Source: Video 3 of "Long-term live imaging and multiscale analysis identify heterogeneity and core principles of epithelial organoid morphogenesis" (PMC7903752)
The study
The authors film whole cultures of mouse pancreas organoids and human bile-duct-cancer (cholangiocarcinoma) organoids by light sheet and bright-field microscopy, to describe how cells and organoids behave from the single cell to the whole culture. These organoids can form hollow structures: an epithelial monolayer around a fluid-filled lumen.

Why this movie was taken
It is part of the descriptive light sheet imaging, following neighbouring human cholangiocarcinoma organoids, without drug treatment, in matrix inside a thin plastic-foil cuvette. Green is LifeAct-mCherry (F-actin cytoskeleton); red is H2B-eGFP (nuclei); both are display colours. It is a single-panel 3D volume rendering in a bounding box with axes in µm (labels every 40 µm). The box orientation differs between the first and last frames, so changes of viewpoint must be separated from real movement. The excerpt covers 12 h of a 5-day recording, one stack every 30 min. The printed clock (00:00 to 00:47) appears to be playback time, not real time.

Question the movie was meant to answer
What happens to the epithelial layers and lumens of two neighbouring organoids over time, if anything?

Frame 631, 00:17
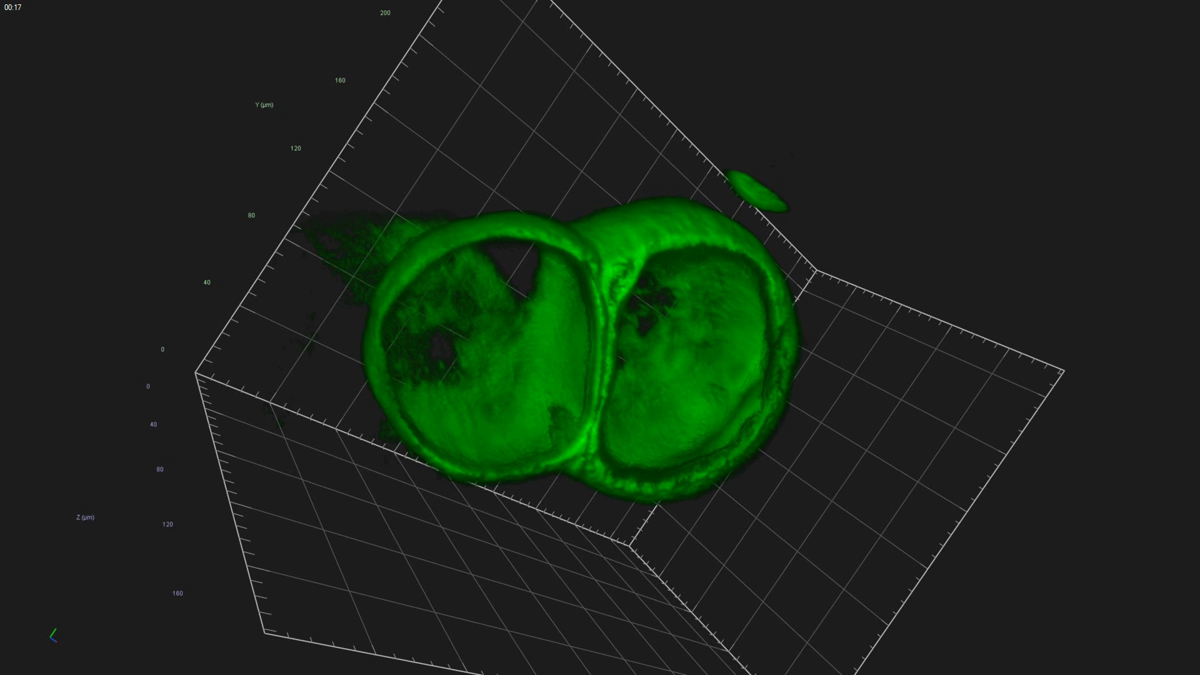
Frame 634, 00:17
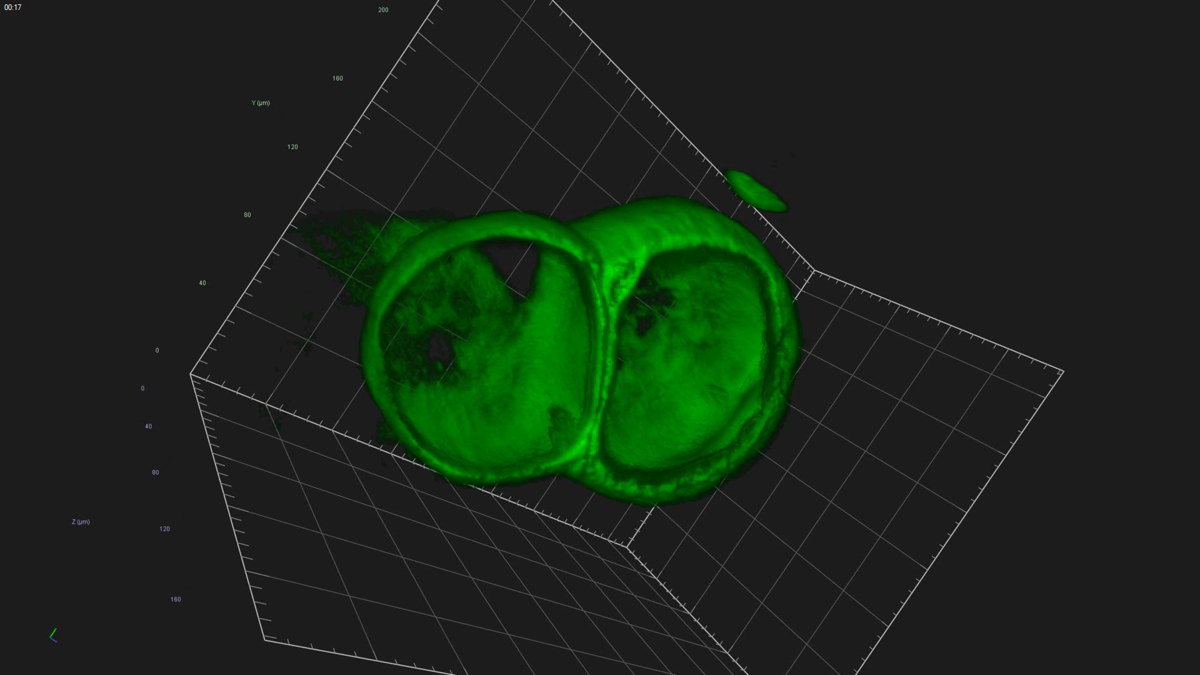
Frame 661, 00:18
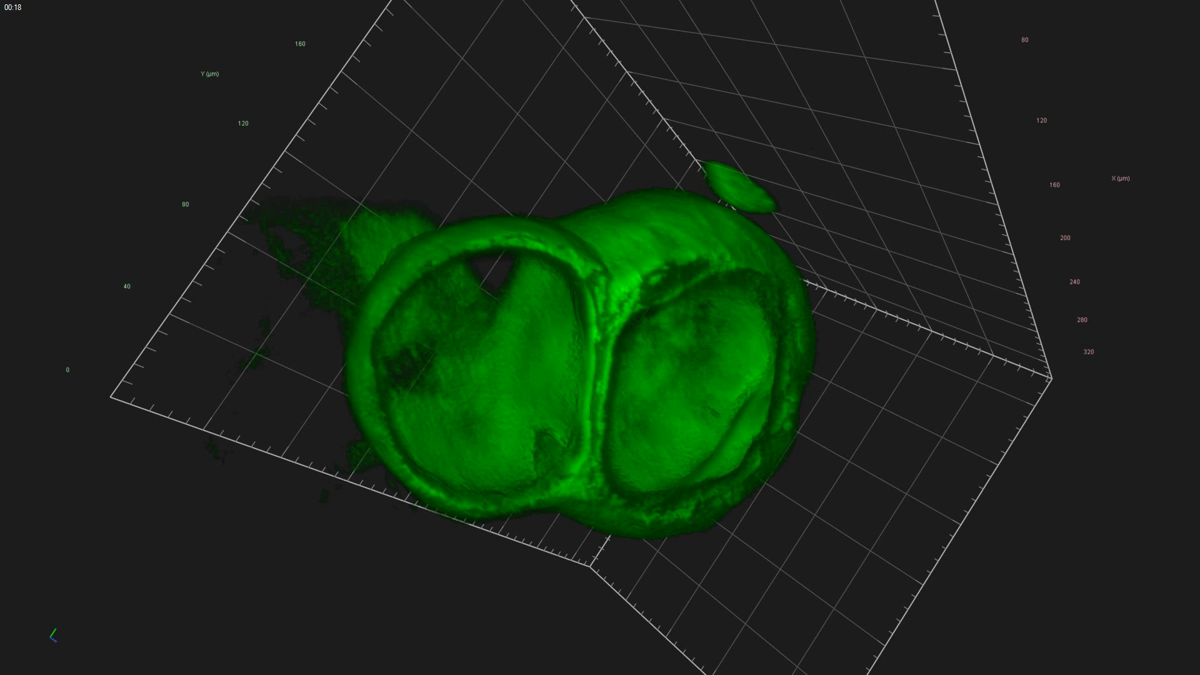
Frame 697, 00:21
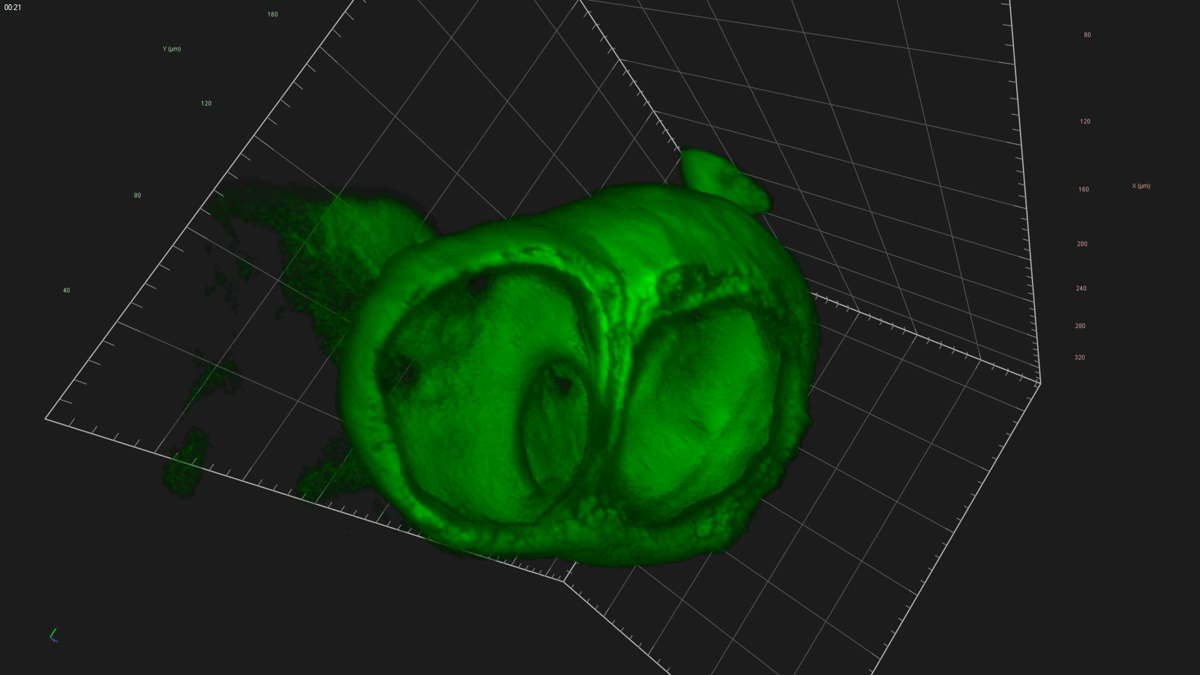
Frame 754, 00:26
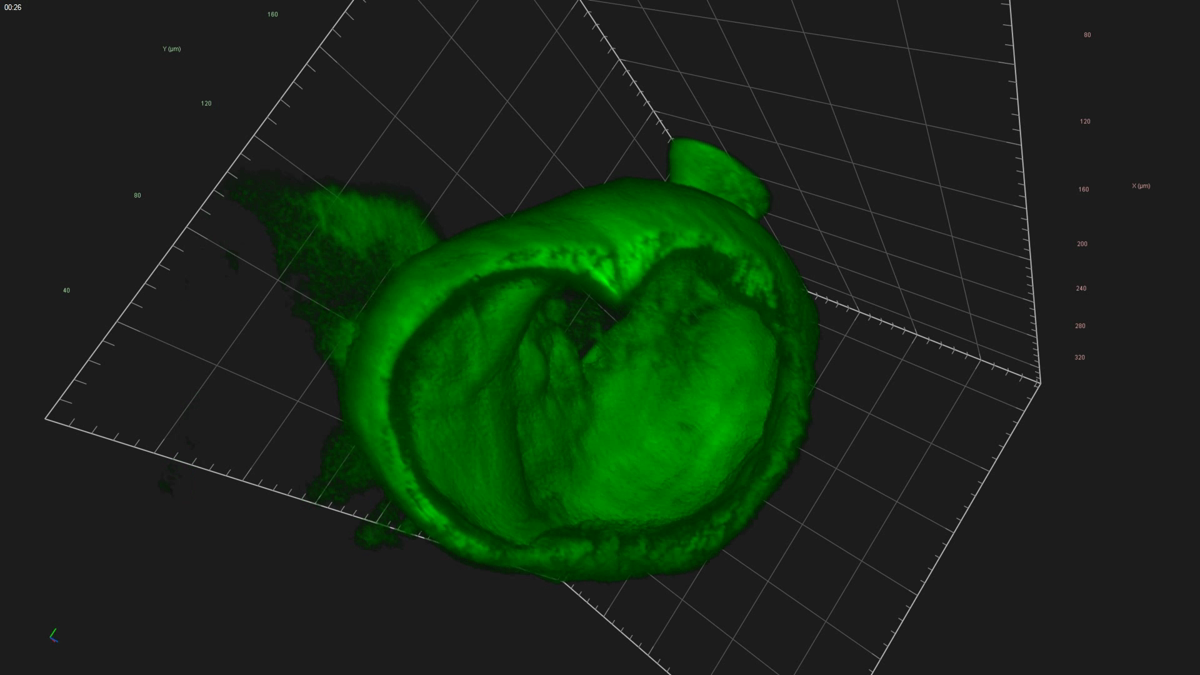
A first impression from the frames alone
A single smooth-edged hole opens abruptly in a long-stable septum and joins the two lumens. The frames show an unbroken septum at clock 00:18-00:19, an oval hole at 00:20, about double that length at 00:21, and an opening across much of the face at 00:22. The view is nearly still over this interval. Adhesion had lasted at least 19 clock steps before this, so the breach looks like a threshold event rather than gradual thinning. Opening two apposed monolayers requires local loss of cell-cell contacts and, if they meet by their basal sides as expected, of any basement membrane between them. That makes it different from fusion of lumens within one cyst. The trigger is not visible; pressure-driven tearing, active contraction, loss of one cell or matrix digestion are all possible.

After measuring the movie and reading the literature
One hole joins the cavities of touching organoids
In one filmed pair of touching hollow bile-duct-cancer organoids, an oval hole appears in the wall between them from one image to the next and widens until they share one cavity, as the authors themselves report and show.

What cannot be tested comes first: the cause of the breach. Only actin and nuclei were imaged, every 30 min, and only a rendering is available. Pressure, contraction, cell loss and matrix digestion therefore stay open.

What is seen is clear. Two hollow cholangiocarcinoma organoids lie together, their walls forming a shared septum between two fluid-filled cavities. The camera comes to rest at about frame 681 and the bounding-box grid stays put afterwards. In that fixed view the displayed septum face is whole at clock 19, has one oval hole at 20, a hole about 1.6 times longer and twice the area at 21, and at 22 an opening through the cut edge. Three of three passes through these steps show the same order, with the far wall and nuclei visible through the hole. It is a real passage, in 1 of 1 septum filmed. The cut-away half is hidden, so a second hole is not excluded.

The claim of an abrupt threshold event fares less well. At 30 min sampling any quick opening looks abrupt. The site also changes beforehand. Followed backwards in the green-only pass, it is as bright as its surroundings at clocks 16-17, about 15-20% dimmer at 18 and about 25% dimmer at 19, when it ranks among the darkest 2-3% of points on the face. The replay gives the same order. A ragged low-actin patch sits just beside it throughout. This goes against 'not gradual thinning', but does not prove thinning: the tissue shifts between clocks 17 and 18, the point followed may not be the same cells, and surface tilt can dim a rendering.

The event itself is the authors' own. Their text says touching monolayers 'initiate an opening connecting both lumens', the legend gives one hour, and the Discussion invokes rupture and hydraulic fracturing. Fig. 2 prints renderings matching these time points with an arrowhead on the hole. Fig. S7 shows a second pair with an oval actin-rimmed hole; Fig. 7 draws fusion without a septum hole and Fig. 1 has no fusion row. None of the 4 other movies opened resolves a breach. The nearest other work opened, PMC12238380, shows pressurised lumens within one cyst merging by breaking junctions.

For anyone using the timing: the Fig. 2 renderings seem to cover 2 h, not the 6 h of their labels, and the clock about 24 h, not 12; both are matches by eye.

Verdict: true, and already described and pictured in the source paper. Only the possible dimming before the breach is left as new, in one septum, and it needs raw stacks.

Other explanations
Triggers, all untested here:
Pressure-driven (hydraulic) rupture, about 0.45. For: neighbouring lumens in MDCK and pancreatic spheres fuse by breaking junctions, and inflation does this within minutes in MDCK (PMC12238380); the authors cite hydraulic fracturing. Against: no pressure readout; prior dimming does not need it, though stretch under pressure could also cause it.
Local weakening first (thinning, actin loss or cell rearrangement), about 0.4. For: the two-step dimming and the adjacent low-actin patch. Against: n = 1; the clock 17 to 18 step also moves the tissue widely, so the followed point may not be the same cells.
Active contraction or matrix digestion, about 0.15. No marker either way.
Display explanations: rendering artefact, opacity threshold or moving cut plane, below 0.03 (view and grid fixed; same event in Fig. 2 projections). Opening already present in the hidden front half, about 0.1; the cut edge is continuous at clocks 19-21 but the front half is not shown.

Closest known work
PMC7903752 (source, opened): same movie, same event, described and drawn; it does not measure the hole or look for a precursor in the passages read. PMC12238380 (opened): neighbouring lumens inside one MDCK or pancreatic sphere fuse by breaking the junctions between them, driven by pressure; differs because the lumens belong to one cyst. PMC8097322 (passages opened): airway organoids fuse by surface integration, luminal clearance and lumen connection in packed aggregates; not one hole in one septum. PMC8445475 and PMC10656516 (abstract openings only): physics of lumen coarsening and hydraulic microlumens. What is left as new: only the possible dimming of the site before the breach, n = 1.

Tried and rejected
Viewpoint or cut-plane change: rejected, camera and grid fixed. Intact but dim bilayer: rejected, far wall and nuclei visible through the opening, which later reaches the cut edge. The dark patch as an earlier hole: not supported, it is ragged, does not open out and has nuclei in it. Nuclear overlay as the source of the prior dimming: rejected, the green-only pass gives the same order. Firm claim of thinning: not made, because tissue moves at the 17 to 18 step and no drift correction was possible across clock steps. More breaches in Videos 1, 2, 4, 6: 0 of 4 resolvable.

